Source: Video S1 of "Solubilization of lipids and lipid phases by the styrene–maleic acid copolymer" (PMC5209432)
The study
The authors add the styrene–maleic acid copolymer (SMA), used to extract membranes as nanodiscs, to synthetic model membranes and ask whether it has a preference for particular lipids or lipid phases.

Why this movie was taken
It follows SMA acting on a membrane with two coexisting phases. There are no cells: the sample is a flat supported lipid bilayer of di-18:1 PC, brain sphingomyelin and cholesterol (equimolar), at room temperature under a continuous flow of SMA solution. Green is Top-Fluor-cholesterol, the liquid-ordered (Lo) phase probe; red is rhodamine-PE, the liquid-disordered (Ld) phase probe. This assignment is inferred from the text and figure legend. Single merged confocal view, 100× objective; the two colours are imaged one after the other. The printed clock runs from 0 to 91.22 s over 48 frames, about 1.9 s apart on average. No scale bar; the methods give 0.41 µm per pixel for the images. SMA dose is probably 1% (w/v), and the moment it reaches the bilayer is not stated.

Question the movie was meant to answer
Does each probe's signal change during SMA flow, and if so when, where and how much?

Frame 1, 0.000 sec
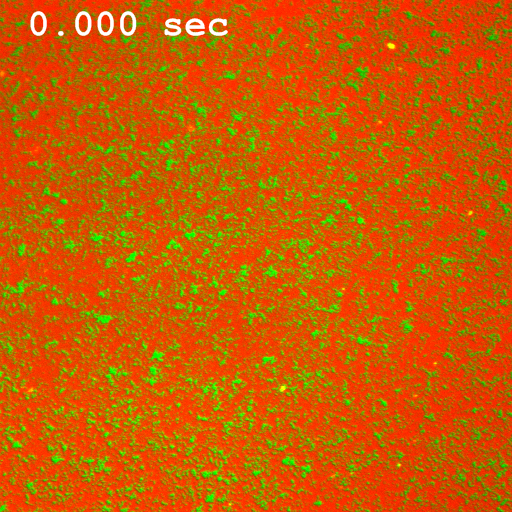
The membrane has separated into two coexisting fluid phases and still looks intact. Sphingomyelin's largely saturated chains pack tightly with cholesterol into the liquid-ordered (Lo) phase, while the kinked, unsaturated chains of di-18:1 PC favour the looser liquid-disordered (Ld) phase. Rhodamine-PE fills a continuous Ld background, and Top-Fluor-cholesterol marks many small, ragged Lo domains scattered through it, some joined into larger patches. In free-standing membranes, line tension rounds such domains and merges them; here, friction with the solid support probably pins them, which would explain their irregular outlines. The few bright spots carrying both probes are probably adhering vesicles or lipid aggregates rather than a third phase.

SMA is an amphipathic polymer: its styrene groups insert among the acyl chains, while its maleic acid groups stay in water. In other membranes, enough polymer breaks the bilayer into nanodiscs. Tight Lo packing should hinder insertion, so the experiment asks whether Ld lipids leave first, which flow would carry away as loss of rhodamine-PE. Neither phase shows obvious holes or bare support at this resolution, so there is no visible solubilization yet. This frame serves as the baseline, although SMA's arrival time is unknown and each probe reports its phase only indirectly.

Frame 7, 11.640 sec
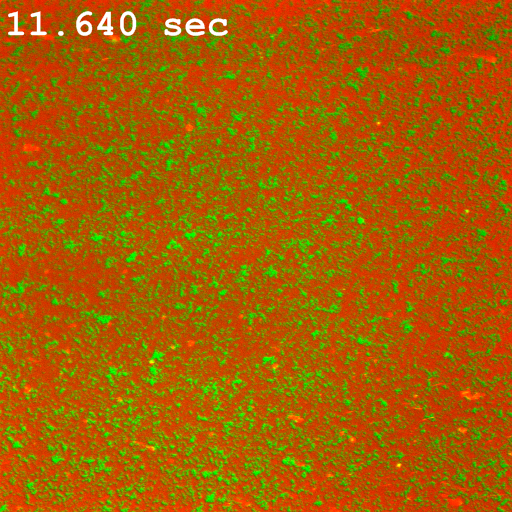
The liquid-disordered (Ld) phase is changing first, while the liquid-ordered (Lo) domains hold. Rhodamine-PE dims steadily and almost evenly across the Ld background from the first seconds, losing 15–19% everywhere by 11.6 s, yet Top-Fluor-cholesterol domains keep their positions and outlines and lose only about 3–4% of their brightness. That fits SMA inserting into loosely packed Ld lipid and either extracting or diluting it, but a slow fade that is the same everywhere is also what photobleaching of rhodamine would give, so dimming alone does not prove solubilization.

The stronger sign comes at 11.6 s, when about 50 rhodamine-PE-rich patches and short streaks appear where one or two were visible before. They lie almost entirely in the part of the field scanned later, so the burst probably began abruptly, partway through this roughly two-second scan; it may mark SMA's arrival. The patches carry little extra Top-Fluor, so they are Ld-like lipid. Probably polymer insertion expands the Ld membrane until excess lipid buckles or peels off; passing lipid debris is the alternative, and line scanning would draw fast-moving debris out into streaks. One dual-labelled particle drifts across the stationary domains, speeding up from about 1 to 10 µm per second, and another, still through 9.7 s, is gone by 11.6 s. Both support loosely attached lipid being dragged by a strengthening flow. No clear holes have opened.

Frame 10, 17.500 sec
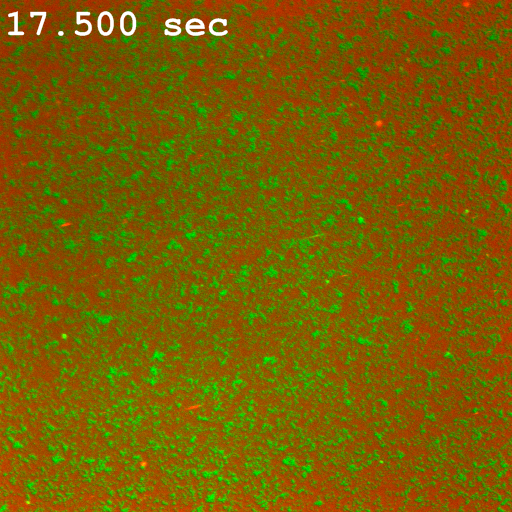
The liquid-disordered (Ld) phase suddenly loses rhodamine-PE about three times faster, and its burst of bright patches is already ending. The rhodamine signal, 83% of its starting value at 11.6 s, is 66% at 15.6 s and 60% at 17.5 s. The patches and streaks are most numerous at 13.6 s, about 100 across the whole field, many drawn out along a similar direction; only about a quarter remain at 15.6 s and fewer at 17.5 s. A few stay in place between scans, so some lipid is attached, but most are replaced by new ones. Probably SMA-swollen Ld lipid buckles off the bilayer and is sheared away; a passing wave of debris remains possible.

The fade accelerates with the burst while whole-field Top-Fluor-cholesterol stays level, which favours extraction or dilution by arriving SMA over steady bleaching or a general loss of focus. The dim strip with a sharp edge at 13.6 and 15.6 s fits this: its brightness matches the next scan, so it shows the continuing fade rather than uneven illumination.

The Lo domains stay pinned, but Top-Fluor contrast drops: domains dim by about 12% while the membrane between them brightens by about as much. Labelled cholesterol may be spreading out of Lo domains, fading rhodamine may be quenching Top-Fluor less, or focus may be drifting; Lo solubilization is not established. The drifting dual-labelled particle stops at 15.6 s and stays attached.

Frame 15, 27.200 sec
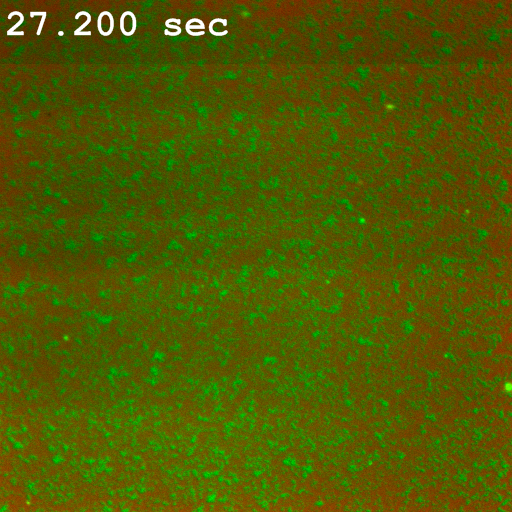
The Ld phase keeps losing rhodamine-PE, down to about 40% of its starting signal, and Lo domains now clearly lose Top-Fluor-cholesterol contrast as well. The domains stay pinned with recognisable outlines and dim by about 15%, while the membrane between them brightens slightly to 23.3 s and then levels off, so whole-field Top-Fluor falls by only about 5%. Little labelled cholesterol has therefore left the bilayer. SMA may be loosening the difference between the phases, letting labelled cholesterol spread into Ld membrane. Defocus is at least as likely a contributor: the fine texture of the membrane softens and attached particles dim, although they stay compact.

The protrusion phase is over: the last rhodamine-rich streaks and two stationary spots persist at 19.4 s and are gone by 21.4 s, so flow or SMA has probably removed them. A few dual-labelled particles appear later, probably lipid arriving from elsewhere. One tiny dark spot, faint at 21.4 s and clear from 23.3 s, opens within a formerly bright Ld patch and may be a first hole, but the bilayer remains otherwise continuous. The sharp-edged dim strip again matches the next scan, so it records the ongoing fade.

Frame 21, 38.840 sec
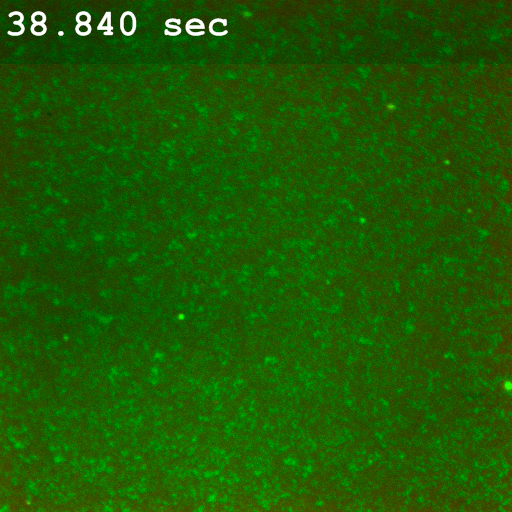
The Ld phase keeps losing rhodamine-PE without visibly breaking open, and by 38.8 s only a weak signal remains, strongest toward one side of the field. The fade is gradual through 35.0 s, with no new burst of streaks. Top-Fluor-cholesterol still gives a diffuse signal between the Lo domains, so Ld membrane has probably not simply disappeared. SMA may be removing or diluting lipid while the remainder spreads to fill the gaps, or making holes too small to resolve; bleaching could also contribute.

The Lo domains remain pinned and recognisable through 35.0 s, then look fainter and softer. That late change follows an imaging break at 36.9 s, where rhodamine is absent, so it may partly reflect focus or acquisition settings rather than Lo solubilization. The tiny dark spot has not grown, so hole opening remains unproven. New particles settle at 33.0 and 35.0 s and stay put, probably flow-borne lipid sticking to the bilayer.

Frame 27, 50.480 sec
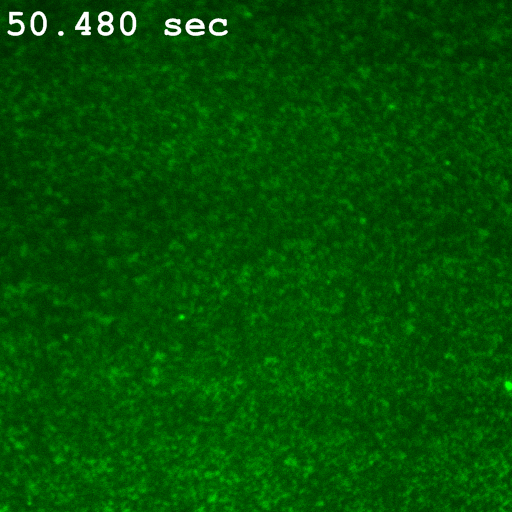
The Ld phase has now lost essentially all visible rhodamine-PE, while Lo domains survive in place. The remaining signal fades gradually from 38.8 s, lingers longest toward one side, and is nearly gone by 46.6 s; one tiny rhodamine-rich spot outlasts its surroundings and disappears by 48.5 s. The fade is smooth, with no new streaks or tears, so SMA is probably removing Ld lipid, or at least its probe, in pieces too small to resolve. Bleaching, or signal falling below the display threshold, could finish the fade.

Top-Fluor-cholesterol still marks the same pinned domains and a diffuse signal between them, so loss of rhodamine-PE does not mean the Ld membrane is gone. Attached dual-labelled particles also lose their rhodamine share without moving, which fits either extraction or bleaching. The domains dim and soften at 50.5 s, but particles dim too, so a focus or illumination change is as plausible as Lo solubilization. The earlier possible hole has not expanded.

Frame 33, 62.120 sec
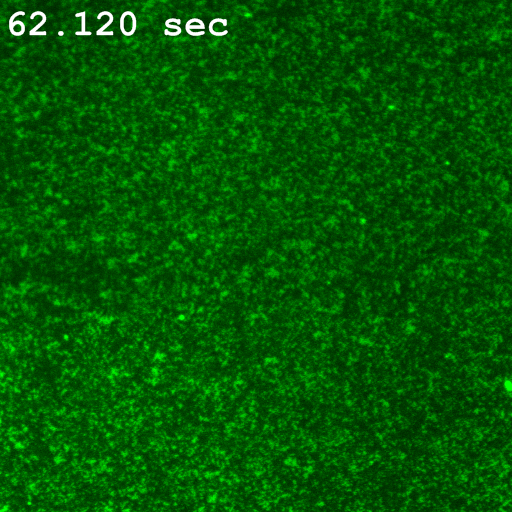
The Lo domains have largely survived to this point, and their fading was at least partly optical. Top-Fluor-cholesterol dims slightly further through 54.4 s, then brightens and sharpens from 56.3 s, most strongly at first toward one side of the field and covering most of it by 60.2 s. The domains reappear in the same places, and attached particles become narrower and brighter with them, which fits a slightly tilted bilayer coming back into focus better than Lo lipid reassembling. The softening at 38.8 and 50.5 s is therefore weaker evidence for Lo solubilization than it seemed.

Rhodamine-PE does not return with the sharper view, so defocus alone cannot explain its loss; extraction, dilution or bleaching remain. The Top-Fluor texture is now finely granular between the larger domains, but this is not a new structure: about 84% of the grains sit on small Lo domains already present at the start, against 14% expected by chance. The smallest Lo domains have therefore survived too, and the grain gives no evidence of pores. No large hole or moving edge appears, so much of the membrane remains attached.

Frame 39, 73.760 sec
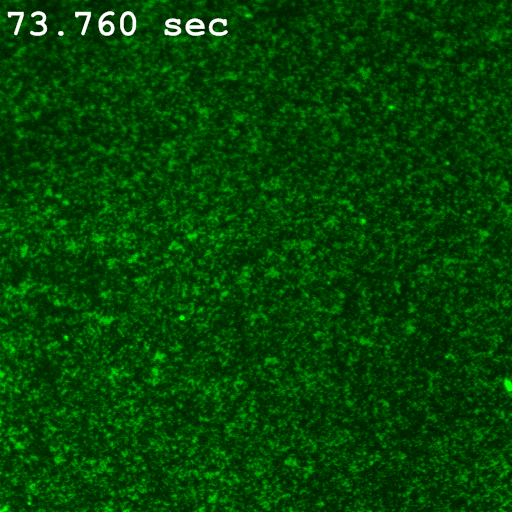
The Lo domains stay pinned while the membrane between them loses Top-Fluor-cholesterol signal faster than they do. Between 62.1 and 69.9 s the Lo sites dim by about 4% and the membrane between them by about 15%, so the contrast between the phases rises from roughly 1.9-fold to 2.2-fold. The dark areas emerging between the grains are the original Ld regions, and the grains are the small Lo domains of the first frame, so no new porous structure is forming at this resolution. Sharper focus, which removes haze between domains, explains the rising contrast most simply; SMA removing residual lipid from Ld regions, with tightly packed Lo patches more resistant, could add to it. Uniform bleaching alone would dim both in proportion.

By 73.8 s the domains dim too and whole-field Top-Fluor is about 20% below its 62.1 s level, which could be lipid loss, bleaching or focus drift. Attached particles hold their positions, rhodamine-PE does not return, and no large hole or retreating edge appears. Any lipid loss is therefore gradual and dispersed, consistent with removal in pieces too small to resolve.

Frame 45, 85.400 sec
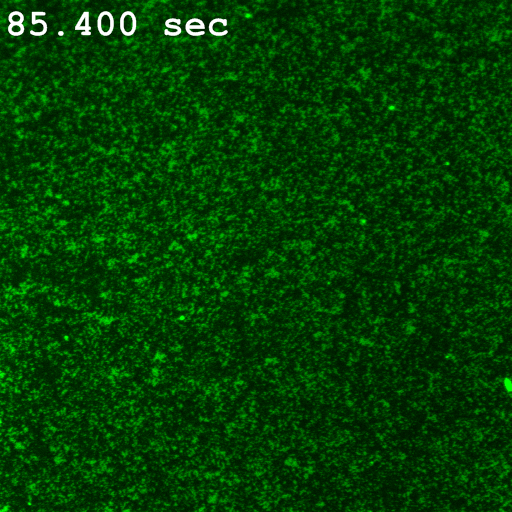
The Lo domains remain attached and keep their pattern, but the Top-Fluor-cholesterol signal does not fully recover, so a slow loss continues beneath a focus change. Top-Fluor dims and blurs to a low at 77.6 s, then recovers and sharpens by 83.5 s, with the same domains and attached particles in the same places. Lipid carried off by SMA would be unlikely to return in the same pattern, so this dip is probably focus drift. By 85.4 s, however, the view is sharper than at 73.8 s and yet the whole field is about 10% dimmer. Better focus should not lower the signal, so labelled cholesterol is slowly being extracted or bleached; nothing here separates the two.

At 83.5 s Lo sites are about 2.4 times as bright as their surroundings, close to the 2.5-fold contrast of the intact bilayer at the start. The finely grained look is the original pattern of small Lo domains in focus again, not a newly porous remnant. Rhodamine-PE stays absent and no large hole opens. The clearest contrast remains early loss of the Ld probe against persistent Lo domains.

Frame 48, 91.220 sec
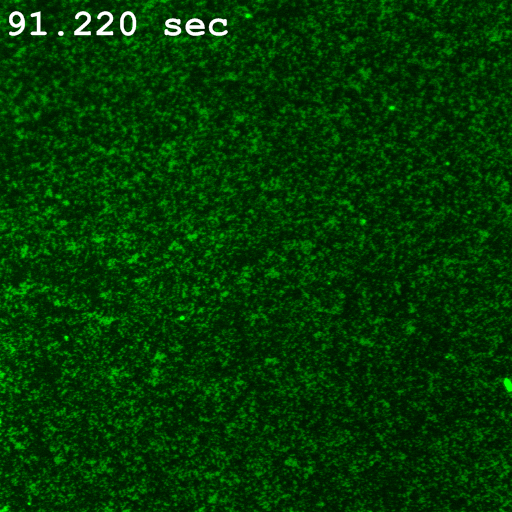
The Lo domains are still attached in their original pattern, but the membrane has not reached a steady state: Top-Fluor-cholesterol keeps falling. Its whole-field signal drops about 8% between 85.4 and 91.2 s, and about a third since 64 s, with no sign of levelling off. SMA may still be removing lipid in pieces too small to resolve, or Top-Fluor may be bleaching. The pattern softens at 89.3 s and sharpens again at the end, and nearly all attached particles keep their places.

Allowing for less than a micrometre of drift, even the fine grains coincide with Lo domains present in the first frame. Lo sites and the membrane between them both end at about 60% of their starting Top-Fluor signal, so the contrast between them is again about 2.5-fold, as at the start. Bleaching, or removal from both phases alike, would produce such a proportional loss; Top-Fluor itself therefore gives no sign that Ld membrane was stripped selectively. Rhodamine-PE, essentially gone by about 48 s, never returns. Its faster loss fits SMA extracting loosely packed Ld lipid before tightly packed Lo lipid, but the two dyes may also bleach at different rates. Without a polymer-free control, the movie shows unequal probe loss rather than selective solubilization.

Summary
The supported bilayer begins as two coexisting fluid phases: tightly packed Lo domains of sphingomyelin and cholesterol, pinned within a looser, PC-rich Ld membrane. SMA's styrene groups are known to insert among acyl chains and break bilayers into nanodiscs, and tight packing hinders insertion, so Lo domains were predicted to resist it [PMC4698303]. Here the Ld phase loses rhodamine-PE slowly and evenly until about 11.6 s. Rhodamine-rich patches and streaks then burst out abruptly, peak at 13.6 s and mostly vanish by 15.6 s, while the fade becomes about three times faster; this probably marks SMA's arrival. The signal reaches display black by about 48 s. The Lo domains lose Top-Fluor-cholesterol contrast from about 13 s, but stay in place, and the contrast returns almost completely by the end. Much of the blurring was therefore focus drift, with sharpening at 56–60 and 78–84 s. Top-Fluor keeps falling after 64 s and has not levelled off at 91.2 s. The late fine grain is the original pattern of small Lo domains. No large hole or retreating edge ever appears, so any lipid loss is dispersed.

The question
Both probe signals change, but unequally. Rhodamine-PE falls throughout the Ld membrane, to about 83% of its start at 11.6 s, 60% at 17.5 s, 25% at 35.0 s and below display by about 48 s, lingering slightly longer toward one side. It does not return when focus improves, although the display cut-off could hide a weak remainder. Whole-field Top-Fluor is nearly unchanged to 35 s: domains dim by about a quarter while the membrane between them brightens by about a third. Both then fall, ending at about 60% of their starting values, with Lo domains still about 2.5 times brighter than their surroundings. The frames at 0, 11.6, 17.5, 50.5 and 91.2 s show this sequence. The movie answers when and where clearly, but how much only approximately, because display scaling and focus drift affect brightness. It does not prove selective solubilization: no polymer-free bleaching control is shown, and SMA's arrival is only inferred.

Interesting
First, the burst begins within one two-second scan, and the rhodamine fade accelerates with it while whole-field Top-Fluor stays level. SMA may expand Ld membrane before extracting it. I am confident of the burst and its timing, less sure it is buckling rather than passing debris, which line scanning would also draw out into streaks. Faster imaging with side views and a fluorescent SMA to time its arrival would test this.

Second, Top-Fluor appears to move from Lo domains into the surrounding membrane up to about 35 s, then the original contrast comes back. Defocus explains much of this; cholesterol spreading into Ld membrane, or less energy transfer to the vanishing rhodamine, could add to it. Confidence in real redistribution is low. Focus-locked imaging and a sample without rhodamine would separate these.

Third, Lo domains, down to the smallest resolved, neither move, merge nor visibly shrink as the Ld probe vanishes, and Top-Fluor finally falls in proportion in both phases. In cells, membrane rafts also resist SMA [PMC11002605]. I am confident of the pinning; whether Ld membrane is truly gone between the domains is open. Atomic force microscopy could reveal gaps, and a polymer-cushioned bilayer could test anchoring.

